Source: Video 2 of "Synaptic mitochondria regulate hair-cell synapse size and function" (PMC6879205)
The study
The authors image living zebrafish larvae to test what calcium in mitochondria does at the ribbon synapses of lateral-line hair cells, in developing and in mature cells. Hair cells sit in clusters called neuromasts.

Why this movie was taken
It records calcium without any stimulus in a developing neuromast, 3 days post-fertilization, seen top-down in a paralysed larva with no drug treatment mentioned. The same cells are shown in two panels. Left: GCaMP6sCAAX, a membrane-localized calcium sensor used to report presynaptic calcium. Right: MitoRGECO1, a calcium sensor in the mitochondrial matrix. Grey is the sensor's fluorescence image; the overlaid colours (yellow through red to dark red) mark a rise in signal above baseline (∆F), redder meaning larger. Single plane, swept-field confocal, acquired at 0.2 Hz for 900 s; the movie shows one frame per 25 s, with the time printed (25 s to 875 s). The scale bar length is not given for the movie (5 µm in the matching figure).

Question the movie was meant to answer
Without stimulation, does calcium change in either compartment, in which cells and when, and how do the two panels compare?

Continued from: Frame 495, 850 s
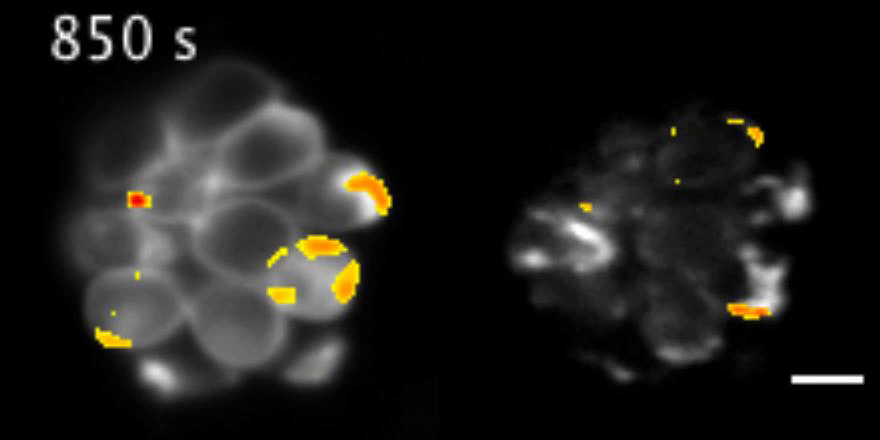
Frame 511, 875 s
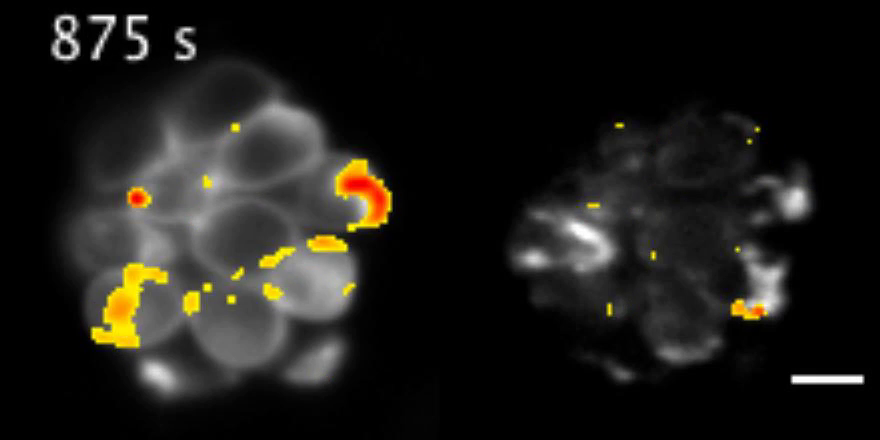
The recording ends with the upper neighbour and the larger cell beside the small peripheral cell building membrane calcium again, while the matrix stays nearly quiet. The upper neighbour's GCaMP6sCAAX rise strengthens into a strong crescent along its outer side, short of its earlier maxima, and the larger cell's edge patch spreads through its outer half, so its short bout has resumed. Neither shows clear matrix loading. The upper neighbour's uptake may still be lagging, but the larger cell has repeatedly failed to load.

The lower neighbour loses membrane signal along its outer side, and its matrix edge keeps a hot spot with little net change, so it does not follow the membrane. The cell beside the upper neighbour retains only matrix specks, completing its recovery.

Across the movie, both compartments show spontaneous, cell-specific calcium rises. Large matrix rises that begin during the recording usually accompany or follow membrane activity, but many membrane bouts leave the matrix unloaded. The slow fade of matrix signal present from the first frame is harder to read, because bleaching could add to it. Coupling through MCU is plausible, though this movie alone cannot test it.

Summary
In immature lateral-line hair cells, spontaneous opening of transduction channels drives CaV1.3-dependent calcium entry at the presynapse (PMC9112283); mitochondria can take up some of it, expected to be through MCU. Here, without stimulation, single cells raised membrane calcium in bouts, from a single 25 s frame to over 100 s, while many central cells stayed near baseline. Single events average about 14 s in other recordings (PMC9112283), so long bouts may be trains. At 25 s, the upper and lower neighbours were high in both compartments; opposite-side mitochondria showed a strong signal, with little membrane activity, that faded by about 425 s. The bottom cell's matrix followed membrane bouts at 275–300, 400–450 and 650–675 s. The small peripheral cell's matrix peaked at 475 s, after its membrane maximum. At 575–600 s one cell at a time was active and no matrix rise was visible, probably partly because the baseline was taken here; activity then resumed at the membrane first. At 800 s the cell beside the upper neighbour erupted in both; its membrane signal had largely fallen by 825 s while its matrix stayed loaded, clearing by 850 s. Most other late membrane bouts left the matrix quiet.

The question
Clearly for the first part: calcium rises spontaneously in both compartments, in individual, mostly marginal cells at different times. The comparison is answered partly. Several large matrix rises coincide with or follow membrane rises in the same cell (400, 675, 800 s) and can outlast them (475, 825 s). In the upper neighbour, lower neighbour and bottom cell, frame-to-frame changes in the two signals go together (r about 0.7 on the displayed colours). The match is incomplete: the larger cell beside the small peripheral cell is active without matrix loading (250, 875 s), and opposite-side mitochondria are raised without matching membrane activity (250 s). Sampling every 25 s, one plane and thresholded overlays limit timing and could hide weak signals. Matrix signal is measured against a late baseline, so bleaching or focus drift could add to the early loads, mostly where resting MitoRGECO1 is brightest. The movie cannot show that MCU or CaV1.3 causes the coupling.

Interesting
1. Activity concentrates in marginal cells. Synaptically active hair cells tend to be younger cells at the neuromast's periphery (PMC10129330), so these may be young. Confidence is moderate for the pattern and low to moderate for age, which the movie does not show. Test: record spontaneous calcium, then score each cell's bundle height or birth date.

2. Similar membrane bouts are accompanied by different matrix signals, even within one cell: the upper neighbour's matrix is loaded at 400 s but nearly quiet at 675 s. Uptake may depend on MCU state, bout history or mitochondrial position. Confidence is low to moderate; the bottom cell still loads at 675 s, so the sensor works there, but bleaching or focus could hide rises in brighter mitochondria. Test: fast volumetric imaging with a ratiometric matrix sensor, with and without MCU block.

3. Opposite-side mitochondria keep a raised signal for roughly 400 s with little membrane activity, whereas the erupting cell clears within about 50 s. Efflux may differ, or influx could be out of plane. Confidence is low: these mitochondria have the brightest resting sensor, and the signal mostly fades, as bleaching against a late baseline would, although a stall at 200–250 s argues against bleaching alone. Test: repeat with a calcium-insensitive matrix protein to measure bleaching, then block CaV1.3 or mitochondrial sodium-calcium exchange separately.

